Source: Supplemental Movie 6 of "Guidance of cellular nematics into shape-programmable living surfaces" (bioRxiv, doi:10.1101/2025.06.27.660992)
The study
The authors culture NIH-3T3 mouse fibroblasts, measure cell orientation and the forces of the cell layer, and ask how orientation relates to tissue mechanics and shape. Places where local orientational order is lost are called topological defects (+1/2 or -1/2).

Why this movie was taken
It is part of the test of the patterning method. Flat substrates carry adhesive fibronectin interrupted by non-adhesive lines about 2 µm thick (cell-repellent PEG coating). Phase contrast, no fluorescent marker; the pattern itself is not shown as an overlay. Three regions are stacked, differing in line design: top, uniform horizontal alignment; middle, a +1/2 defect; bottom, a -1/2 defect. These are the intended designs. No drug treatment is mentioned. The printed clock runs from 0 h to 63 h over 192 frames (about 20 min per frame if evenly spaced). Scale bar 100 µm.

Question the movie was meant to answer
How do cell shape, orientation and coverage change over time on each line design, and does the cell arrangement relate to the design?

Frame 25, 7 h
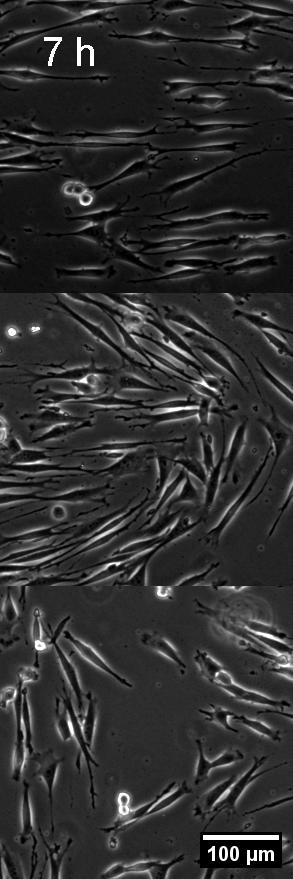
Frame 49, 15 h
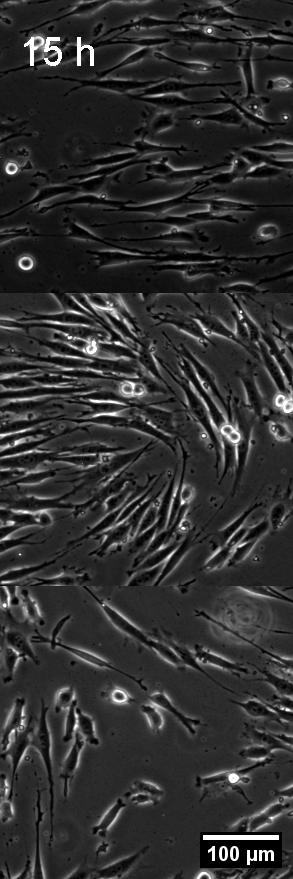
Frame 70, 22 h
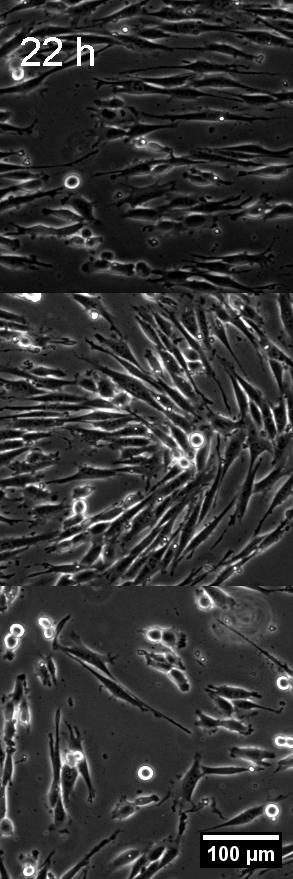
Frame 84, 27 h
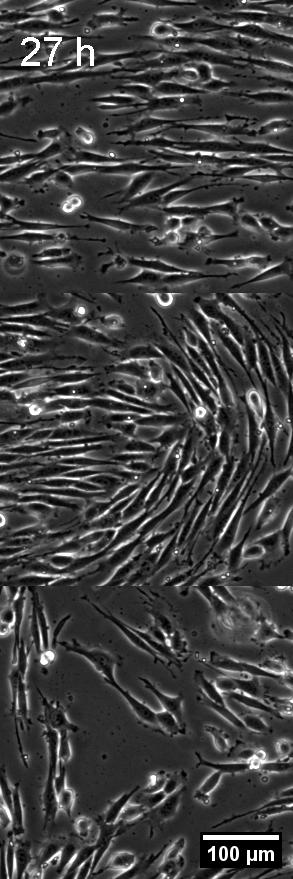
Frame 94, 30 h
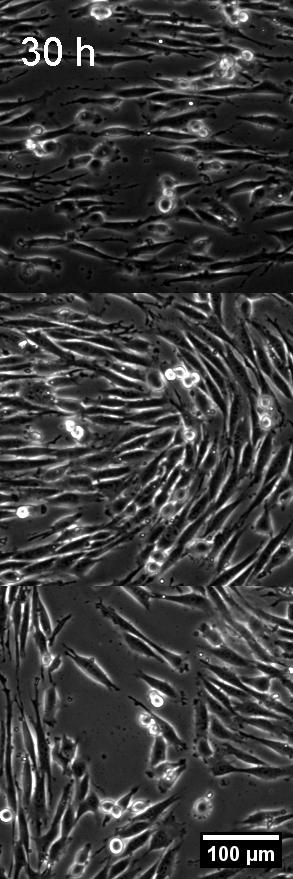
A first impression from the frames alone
Comb-like, beaded protrusions may expose the hidden line pattern. In the close-ups at about 5 to 8 h, and again at gap edges at 28 to 30 h, many cell ends are not smooth lamellae. They are bundles of short, thin, dark fingers or beaded processes with small side spurs, roughly parallel to the local axis. At 0 to 1 h the same kind of cells end in single blunt knobs. PEG lines about 2 µm thick are expected to interrupt adhesion, so one leading edge could be cut into parallel fingers while the body spans several tracks. If so, the cells themselves report line direction and pitch in a movie without an overlay, and guidance would act on protrusions rather than by confining whole cells. The shapes are seen; the link to lines is inference.

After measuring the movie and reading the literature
Finger-like cell ends do not trace the lines
Some fibroblasts on a line-patterned surface end in bundles of thin fingers, but at the six places measured the fingers sit about 8-16 µm apart, closer than the roughly 22 µm between the horizontal printed lines, so they do not mark one finger per track.

What is missing comes first: no sparse unpatterned culture and no actin or adhesion marker was available, so why the fingers form is untested.

The shapes are real. Some spindle ends split into thin, dark, roughly parallel fingers at 5-8 h and at one gap edge at about 28-30 h. The description needs two corrections: a comb is already present within the first two hours, and fingered ends also occur outside the +1/2 region.

The proposed meaning can be tested because Fig. 2B prints the lines over the first time point of these fields. Transferred by eye, the horizontal lines lie about 22 µm apart. At six hand-chosen sites, five in the +1/2 region and one in the uniform region, median finger spacing was 7.9-15.8 µm, below the pitch at 6 of 6; 7 of 161 intervals fell at 18-26 µm. At the five sites with near-horizontal lines, 42 of 58 columns with at least two fingers had two or more in one track. A planted one-per-track comb gave a median of 21 µm, though with some false short intervals. In these sites the combs do not report the pitch.

Direction says less. The early comb lies along the lines. The late comb is nearly horizontal while the printed lines there slope by about 45-50 degrees, but this is one gap edge.

Several results lean the other way. At 4 of 5 horizontal-line sites the fingers lay near lines less often than the average shifted pattern, and half the pitch is 11 µm; the fifth site showed the reverse and none exceeded chance. Lines may therefore split an edge so that fingers arise beside them. Automatic segments gave wider spacing, 12-17 µm, but gave 12 µm in an unpatterned layer too. A line-locking test failed its own planted control and decides nothing. My earlier finger-to-line figures for the late comb are withdrawn because the lines there are oblique.

The likeliest reading remains ordinary fibroblast protrusions mixed with retraction tails, one of which stayed anchored while its body left (one cell). One pronged end appeared on an unpatterned layer (one cell), which shows that lines are not required for a forked end but not how often combs form without them.

The paper says that lines guide initial spreading and, in the passages read, does not mention fingers. Protrusions on flat lines and gap avoidance are published (PMC7357833), as is guidance of single protrusions (PMC5662575). What remains is a small measurement of finger spacing on one design.

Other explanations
1. One finger per track, fingers report pitch (first reader): about 4%. For: early fingers parallel to the lines. Against: 6 of 6 site medians below the pitch; 42 of 58 columns with two or more fingers in one track.

2. Non-adhesive lines locally cut an edge, fingers arise beside lines: about 20%. For: fraction of finger pixels within 2 µm of a line is 0.09, 0.07, 0 and 0 at sites A, B, C, F, against shifted-line means of 0.17-0.19; half-pitch is 11 µm. Against: 0.25 at site E; every value is inside the shift-null range (minimum 0), so no site is significant; early finger positions (y about 162, 170.5, 179.5 with lines at 157.5 and 176.7) are not symmetric about the lines. Site D does not count, because its lines are oblique and I compared it with horizontal ones; its 0.28 is invalid.

3. Phase halo, compression or limited resolution makes the fingers: about 5%. Some beading may be pixel-level; the fingers persist and change over frames.

4. Another cause, such as deposited matrix guiding later fingers: about 6%, untested.

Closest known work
Nearest: PMC7357833 (opened, keyword passages). Myofibroblasts on flat fibronectin lines form many protrusions at both cell ends and short-lived exploratory protrusions across gaps; alignment explained by gap avoidance, with a change from several lines to one at 20 µm. Same: flat adhesive lines orient elongated cells. Different: equal line and gap widths, or 2 µm lines with varied gaps, rather than 2 µm gaps between about 20 µm tracks.

PMC5662575 (opened, keyword passages): contact guidance at the level of single protrusions on aligned fibres; cites NIH 3T3 on lines 2-10 µm apart. Same: the idea that guidance acts on protrusions. Different: fibres, HT-1080 cells, adhesions imaged.

PMC6226003 (abstract only): aligned protrusions against lamellipodia.

Left as new: only the measured finger spacing on this line design, in six hand-chosen sites; no new principle.

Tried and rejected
Row folding on the line pitch: modulation of opposite sign in the two panels at frames 1-5, weak later; few cells and no null. Automatic ridge segments: median spacing 12-17 µm, 25-47% of intervals at 18 µm or more, no peak at the pitch; closer to the pitch than the comb windows, but mixed with cell edges and halos. The same tool gave 12 µm in the unpatterned S1 crop, so it does not tell patterned from unpatterned. Distance-to-line fold with planted fingers: the first plants barely changed the segment count; the second recovered 44% and 20% and the statistic barely moved; its null result does not count. Finger-to-line distances at site D: withdrawn, lines oblique there.

